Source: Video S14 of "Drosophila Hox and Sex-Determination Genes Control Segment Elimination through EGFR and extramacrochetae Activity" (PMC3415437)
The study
The authors film the abdominal epidermis of living Drosophila pupae to ask how Hox genes, sex-determination genes, EGFR signalling and the HLH gene extramacrochetae (emc) shape the seventh abdominal segment (A7), which is present in adult females but absent in adult males. The epidermis contains large polyploid larval epidermal cells and small diploid histoblasts, the precursors of the adult epidermis.

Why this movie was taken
It tests the effect of extra EGF receptor in a male. Genotype UAS-Egfr/+; emc-GFP MD761-Gal4/+. MD761-Gal4 drives Egfr in A6 posterior/A7 anterior and some more posterior cells. Green is emc-GFP, an enhancer trap reporting emc expression in both larval cells and histoblasts; it does not mark the Egfr-expressing cells specifically. Single view, posterior at the top, with the genitalia uppermost, then A7, then A6. Confocal maximum-intensity projections, stated as 10 min apart, about 35 to 44 h after puparium formation; the 77 frames would imply a longer span, so exact timing is unsure. No clock or scale bar is visible in the frames supplied.

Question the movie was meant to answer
With extra Egfr, how do the cells and size of A7 compare with neighbouring segments over time, and what is the emc-GFP signal there?

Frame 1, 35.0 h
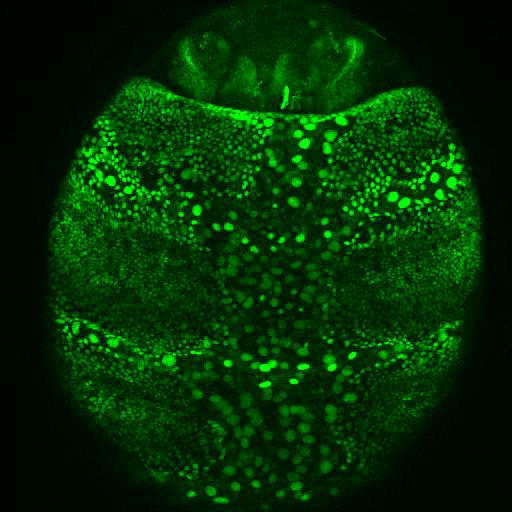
The pupal abdomen is midway through replacing its larval skin. On each side, small diploid histoblasts have multiplied and spread toward the dorsal midline, where large polyploid larval cells still form a continuous strip through A7, A6 and the segment in front. In other work, histoblasts expand as larval cells are extruded basally and eaten by hemocytes, until left and right sheets meet. In normal males A7 goes further: its histoblasts proliferate less, and the segment is later lost by extrusion of its cells, under control of Abdominal-B and the male sex-determination state. EGFR signalling lets expanding histoblasts pass from G2 into mitosis (PMC2672598), and in larval epidermal cells it restrains apoptosis (PMC11472926). Extra receptor driven here therefore asks whether A7 can be enlarged or spared.

At this stage A7, next to the genitalia, holds broad histoblast fields on both sides. Near the midline and on the inner flanks it is at least as long along the body axis as A6; only its lateral margins are clearly shorter. Its histoblast nuclei look larger and more widely spaced than the fine, tightly packed ones of A6, probably because they have divided fewer times. The emc reporter is stronger in many A7 histoblasts than in central A6, and strongest in cells along the segment borders and in larval cells near A7's posterior edge. Because emc-GFP marks both cell types, nuclear size distinguishes them; it does not show which cells carry extra Egfr.

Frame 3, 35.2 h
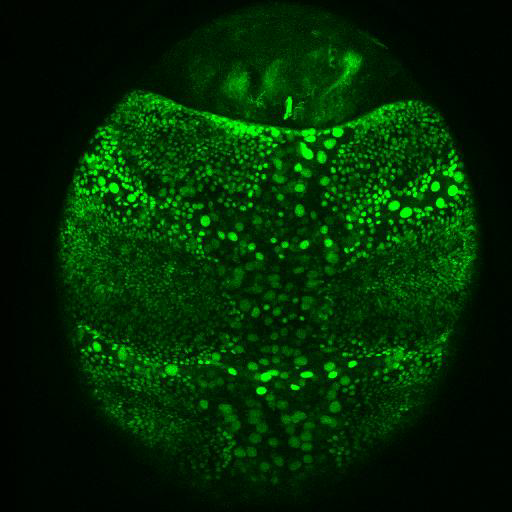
The histoblast fronts keep closing on the dorsal midline, and the larval cells between them are being packed closer together. In A6 the larval strip narrows slightly from both sides, by more than the small overall narrowing that comes with the abdomen's shift. In A7 the fronts move little, but large larval nuclei beside the genitalia draw together until two touch. Probably the advancing histoblasts and contraction of the larval cells both contribute; nuclear reporter alone cannot separate push from pull, and no extrusion can be followed here.

Larval cells also persist laterally, as islands of large, strongly emc-positive nuclei at the A7/A6 border. The five on one flank all remain, so this border is being cleared late.

A7's inner flanks keep nearly their full length. Its midline looks slightly shorter, but the whole abdomen is shifting at the same time, so this is not yet a sign that the segment is being lost. Its emc signal looks slightly stronger, but the shifted focus makes that unreliable.

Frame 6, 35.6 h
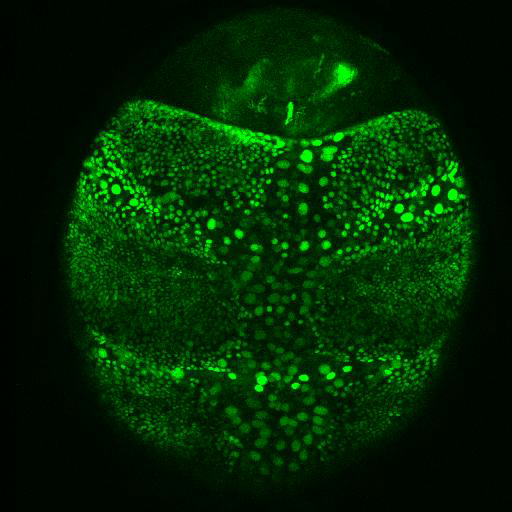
The A6 histoblast sheets are closing on the midline much faster than those of A7. The A6 larval strip loses roughly a fifth of its width in its middle, far more than the abdomen's slight overall narrowing, and its nuclei crowd together. In A7 the fronts barely advance, probably because a smaller, less proliferative histoblast population provides less expansion.

A7's larval cells rearrange locally instead. Beside the genitalia, the two nuclei that had just met now overlap in a single rounded outline, and a second pair next to them converges and overlaps in turn. One nucleus of the pair at the posterior edge is no longer distinct. It may have been extruded, or may be hidden as that edge curves away.

A7 also looks slightly shorter along the body axis, its genital border having moved toward larval nuclei that hold their place. A tilting abdomen could explain this, so it is not yet evidence of loss. The strongly emc-positive lateral islands persist at the A7/A6 border, and A7 histoblasts keep a stronger signal than central A6.

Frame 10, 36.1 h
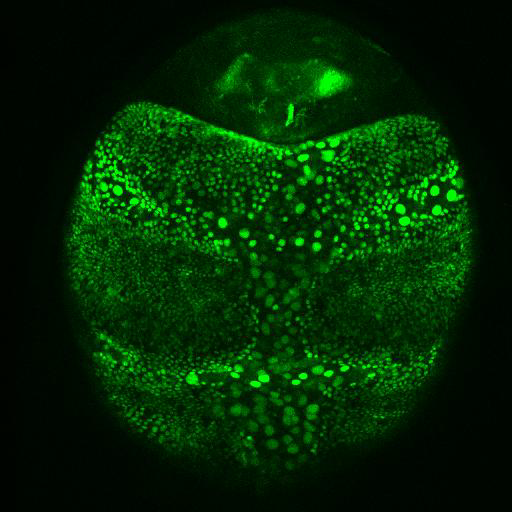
A7's histoblasts have now joined the closure, moving into the larval strip from both sides and narrowing it by almost a third behind the genital border. This weakens my suggestion that a smaller histoblast population keeps A7's fronts slow; closure there may simply start later. The larval cells are mostly being compacted rather than lost: most of A7's midline nuclei can still be followed, closer together, and one beside the genitalia deforms as it is squeezed. A6 closes in parallel, its strip also losing about a third of its width. At A6's anterior border a large lateral nucleus fades from view, probably through extrusion.

A7 shortens further at the midline, by about a tenth, mostly because the genital border dips toward A6. Its inner flanks shorten by only about a twentieth, while A6's flanks lengthen by slightly less than a tenth. Local contraction or tucking under the genitalia could explain the midline dip; whole-segment loss is not evident. The lateral A7/A6 larval islands remain, and A7 histoblasts still show stronger emc signal than central A6.

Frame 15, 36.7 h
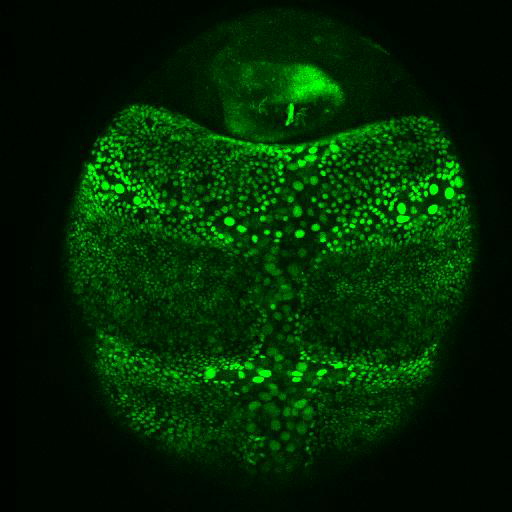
Closure continues in all segments, but now as sustained squeezing of the larval cells, with few visible losses. The A6 histoblast sheets again take about a third of the strip's width, leaving a column only a few nuclei wide. At A6's anterior border, the outlying large larval nucleus on one flank moves steadily toward the midline and its neighbours bunch together, probably because histoblasts behind it advance and the larval cells contract.

In A7, larval cells beside the genitalia are packed into a tight cluster, and one large nucleus there becomes progressively smaller, perhaps as its cell begins to leave. At the A7/A6 border, one midline larval nucleus fades and is gone, consistent with extrusion. The lateral islands keep their large nuclei, with one pair pressed together.

A7 keeps shortening along the body axis, but now from its other end. The genital border holds still at the midline, while the A7/A6 border moves toward the genitalia and takes nearly a tenth off A7 there, with 3 to 12% lost across the flanks. A6 lengthens by about 5%. Nuclei near the border travel with it, so this is tissue movement rather than a change in emc expression. Spreading A6, axial contraction of A7, or both could drive it; no histoblast loss is visible. A7's emc signal still exceeds central A6's.

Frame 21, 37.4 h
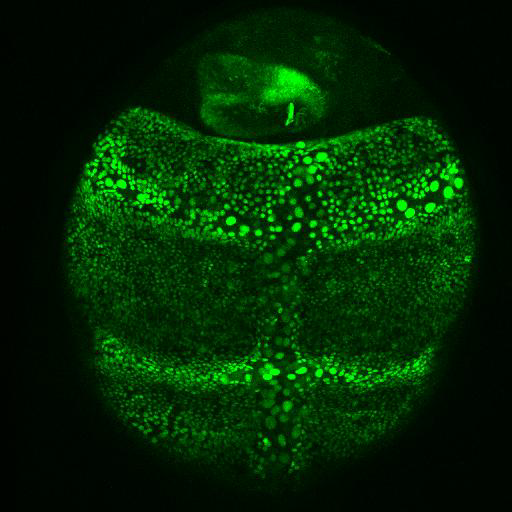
The histoblast sheets now meet the larval strip on nearly equal terms in all three segments, and closure is furthest advanced around the A7/A6 border. There, the emc-rich histoblast bands that flanked a broad gap converge until it is about half as wide. In the segment in front of A6, the larval column also loses nearly half its width, while A6's already thin column narrows only modestly.

Larval cells are still mostly compacted. In A7, most large nuclei beside the genitalia pack together and draw away from the genital border; one slips from view there, and a bright body reappears right at the edge at the end of the interval. At A6's anterior border, the outlying larval nucleus keeps moving medially, then dims late in the interval, probably as its cell begins to be extruded. One lateral A7/A6 island has a nucleus that is no longer distinct; the other island persists.

The A7/A6 border continues to move toward the genitalia. A7 loses about 6% at the midline and 6 to 12% on its flanks, while A6 gains roughly 5 to 14%. The genital border stays still at the midline, so A7 is being compressed as A6 extends; its emc signal still exceeds central A6's. The genitalia swing sideways relative to A7, possibly the end of male genital rotation, which finishes at about 36 to 38 h in other work (PMC4682055).

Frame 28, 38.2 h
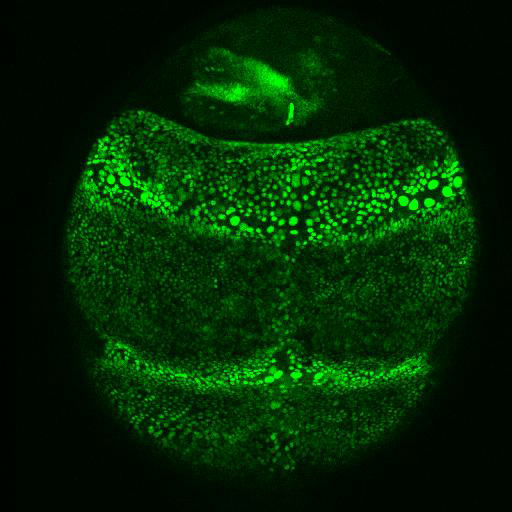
The larval strip passes from compaction to wholesale removal, and the left and right histoblast sheets meet along most of the midline. In posterior A6, large, weakly emc-positive nuclei fade almost where they lie, and a thin seam of small histoblast nuclei replaces the column. In A7, the tight cluster beside the genitalia shrinks and dims over successive frames until histoblasts occupy its place; the bright body at the genital edge stays for only about three frames before it too is gone. Deeper in A7's midline, a pair of large nuclei survives but blurs. Fading in place while neighbours close over suits basal extrusion, although neither the extruded cells nor the hemocytes that would engulf them are visible here. The segment in front of A6 also loses most of its larval nuclei.

Clearance is slowest at segment borders: a few larval nuclei ring a dark, nucleus-poor gap at A6's anterior border, and the lateral A7/A6 islands persist. Extrusion there is probably triggered later.

A7 closes while still shortening, by about 5% on the flanks and somewhat more near the midline, again because its border with A6 moves toward the genitalia. Losing its larval cells has not cost it the segment, and no histoblast loss is seen. Its histoblasts keep larger, sparser nuclei and stronger emc signal than central A6.

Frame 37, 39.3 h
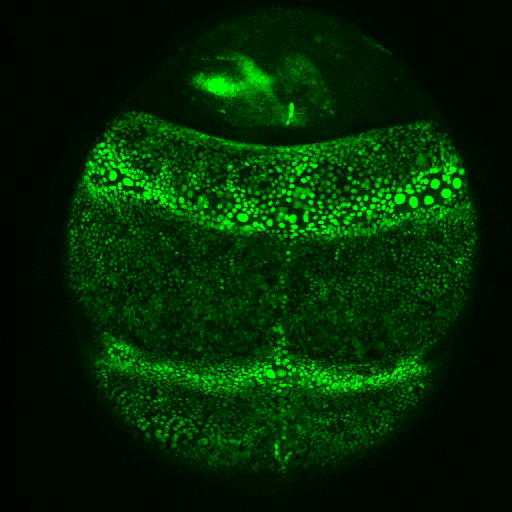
Closure is now finishing along the midline. The larval cells around A6's anterior border are mostly gone: of the larval nuclei that ringed the nucleus-poor gap, about two remain, and emc-rich histoblasts from both sides now fill the space. The seams in A6 and the segment in front narrow to near single-file rows of nuclei, so the sheets have probably almost fused.

A7 is less settled. Several larger, dimmer nuclei persist at its midline, probably the last larval cells there. Large nuclei also remain at its A6 border, one edging medially as histoblasts pack around it. Both lateral islands are essentially unchanged, so their clearance is not tied to midline closure.

A7 shortens at the midline by about a tenth, as its genital and A6 borders approach each other while A6 lengthens slightly. Loss of larval cells and tighter packing at the A6 border could explain this, as could early segment contraction; no histoblast extrusion can be identified. A7 remains broad, with a stronger emc signal than central A6.

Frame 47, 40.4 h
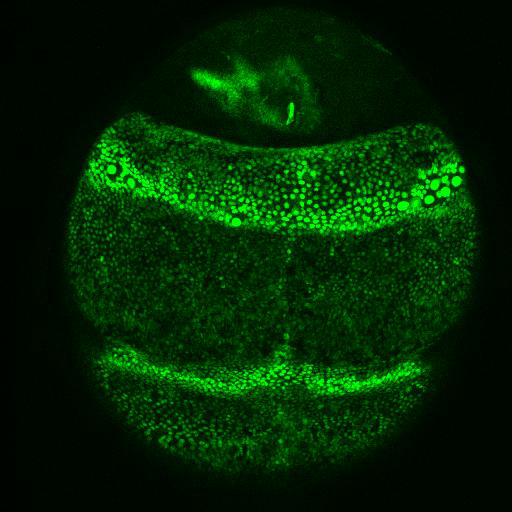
The dorsal epidermis is now almost entirely histoblast-derived, and late larval clearance has shifted to the A7/A6 border. The two larval nuclei left at A6's anterior border disappear and small, emc-rich histoblasts make the border band continuous across the midline. The seams in A6 and the segment in front also fade, suggesting that the sheets have fused.

In A7, the last dim midline larval nuclei lose their outlines, linger as a faint smudge and are gone by about the middle of the interval, with a regular array of large histoblast nuclei closing over their place. At A7's border with A6, the midline larval nuclei are likewise replaced by evenly packed histoblasts, but one beside the midline survives, pressed against the border and no longer edging medially. One lateral island now changes: its two most medial nuclei touch, and then one of them turns within a couple of frames into a diffuse patch where it lay. Spilling of the reporter as that cell breaks down is the likely reading. The opposite island keeps two nuclei.

A7 shortens by roughly another tenth, at the midline and on the flanks, as A6 lengthens, but stays broad. Its emc signal still exceeds central A6's, and I see no wholesale histoblast loss.

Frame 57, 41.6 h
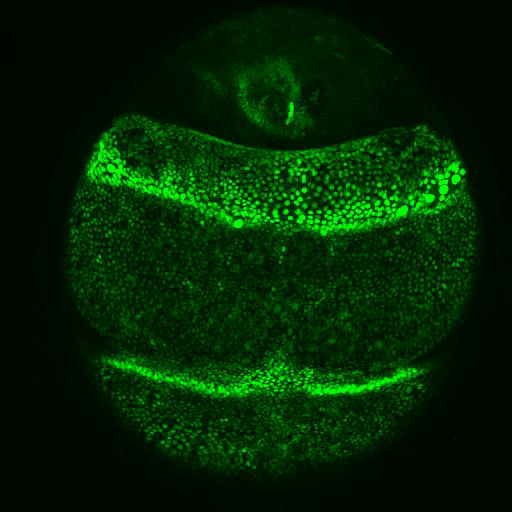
The dorsal surface is now closed, and the system is tidying its segment borders: histoblasts pack more tightly along them while the last larval cells leave piecemeal. At A6's anterior border, the emc-rich band thins on both flanks into a sharp line, probably because cells condense or the border starts to fold; a projection cannot separate these. It stays broader at the midline, where the sheets met last.

At the A7/A6 border, the island that kept two larval nuclei loses the more medial one; the other shrinks and histoblasts fill the clear space around it, consistent with extrusion. In the opposite island, the remaining large nuclei string out along the border and one is no longer distinct. The larval nucleus beside the midline persists.

A7 holds its midline length, so its earlier shortening has paused rather than progressed to loss. Its large, widely spaced midline histoblasts remain and their emc signal still exceeds central A6's, while its posterior flanks stay weaker.

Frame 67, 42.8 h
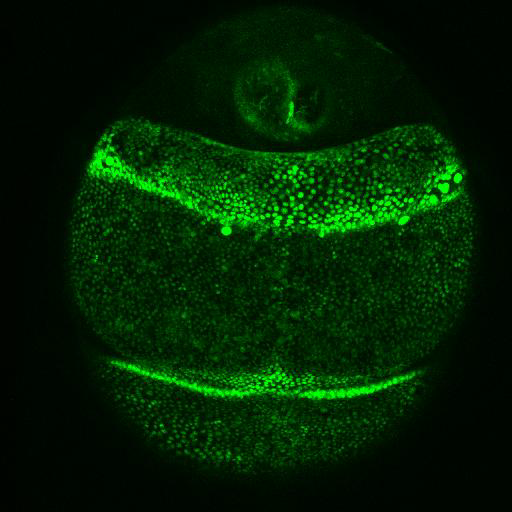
The last larval cells are outlasting midline closure, and two of them now leave the A7 side of the border. The rounded nucleus beside the midline slides laterally and toward A6, slowly at first and then further at the end, until it stands clear of A7's emc-rich band. On the opposite flank, the most medial island nucleus also shifts toward A6. Compacting histoblasts may be pushing these cells out, or they may already have dropped beneath the epithelium; a projection cannot tell. Neither has fragmented. The lone nucleus on the other flank, which I read as being extruded, is still there within its clear space, and three more lateral nuclei persist opposite it.

At A6's anterior border, the broad midline patch of histoblasts flattens toward the sharp flanking line, so this late-closing region is catching up.

A7 shortens barely, if at all, at the midline. Its large, spaced histoblasts remain, with more emc signal than central A6, and I see no wholesale loss of them.

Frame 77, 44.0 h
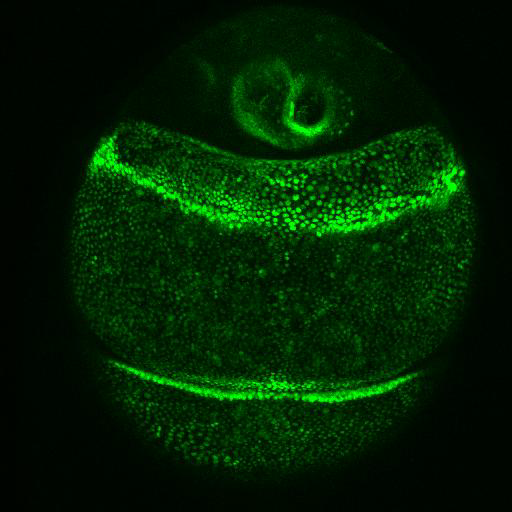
The last border larval cells are now being eliminated. The two nuclei that had shifted to the A6 side of the A7/A6 border lose their compact, bright form abruptly, between one frame and the next: one leaves a diffuse patch, the other a small remnant, and only dimmer specks follow. This favours my suggestion that they had already left the epithelium, and probably reflects breakdown or engulfment. Larger, diffuse bodies change position beneath A6 from frame to frame; they may be hemocytes carrying debris, but no marker identifies them. The lateral islands follow more slowly: the lone nucleus persists until the end of the interval, then is no longer distinct, while the opposite group draws together into an irregular mass.

A7 resumes shortening at the midline, by about a tenth, mainly because its genital border moves toward A6. A clump of histoblasts there flattens into a transverse row, suggesting axial compression rather than cell loss, though tucking under the genitalia could contribute. A7 stays broad, with large histoblasts and stronger emc signal than central A6. A6's anterior border band sharpens across the midline.

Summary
The pupal abdomen replaced its larval epidermis by coordinating histoblast spreading with larval-cell removal. At 35.0 h, large larval nuclei formed a strip along the dorsal midline. By 36.1 h histoblast sheets had narrowed it, with larval cells mostly compacted rather than lost. By 38.2 h most midline larval nuclei had faded where they lay, consistent with the basal extrusion and engulfment by hemocytes known from other work. The sheets had met nearly everywhere by 40.4 h. Larval cells at the A7/A6 border, especially in the lateral islands, lasted longer and were mostly unrecognisable by 44.0 h; several ended abruptly as diffuse patches. Meanwhile the emc-rich band at A6's anterior border sharpened into a line.

A7 closed with A6 and kept its full width, but shortened along the body axis. Between 35.0 and 44.0 h it lost about two fifths to a half of its length, at the midline and on the inner flanks, while A6 lengthened by roughly 40% or more. Tilt and a dipping genital border contribute early. From 36.1 to about 40.4 h the main change was the A7/A6 border moving toward the genitalia, with nuclei travelling with it; shortening then slowed. All times are approximate: at the stated 10 min per frame the film would last nearly 13 h, not 9.

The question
The movie answers partly. With extra Egfr, A7 is still broad and continuous at 44.0 h, with no wholesale histoblast loss visible. It starts at 35.0 h about as long as A6 near the midline and ends at slightly less than half of A6's length. In the study's wild-type male, filmed over a similar period with different markers, A7 shrinks almost to nothing and posterior A6 reaches the genitalia. That comparison suggests A7 is partly spared here, but it rests on single animals. Near the midline A7's histoblast nuclei look larger and more widely spaced than A6's. Its emc-GFP is roughly one and a half to two times that of central A6 throughout, though A7's posterior flanks are weaker. Without a matched emc-GFP control, the movie cannot show that Egfr changed emc. It neither marks Egfr-expressing cells nor shows the adult outcome.

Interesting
1. Larval cells in the lateral A7/A6 islands outlast midline closure (40.4 h). In another emc-GFP male of the study, without extra Egfr but with altered Abd-B and DsxM, the lateral border larval nuclei are gone by about the time the midline there closes. EGFR-ERK signalling restrains larval-cell apoptosis (PMC11472926) and the driver is active around this border, so extra Egfr may itself delay these deaths. The delay is clear; its cause is a guess. Caspase and ERK reporters with marked Egfr-expressing cells could test it.

2. A7's large-nucleus histoblasts are unevenly distributed, more conspicuous on one side of the midline at 44.0 h. They may have divided less or become polyploid. The left-right asymmetry may reflect tilt. DNA measurement, cell-cycle reporters and marking of Egfr-expressing cells would help.

3. The emc-rich band at A6's anterior border sharpens between 40.4 and 44.0 h, and A7's border band also narrows. Cells may be condensing, sorting along a tense boundary, or folding inward. The sharpening is certain; the mechanism is a guess. Optical sections, a myosin reporter and laser cuts across the border could distinguish these, and emc knockdown would test whether emc contributes.

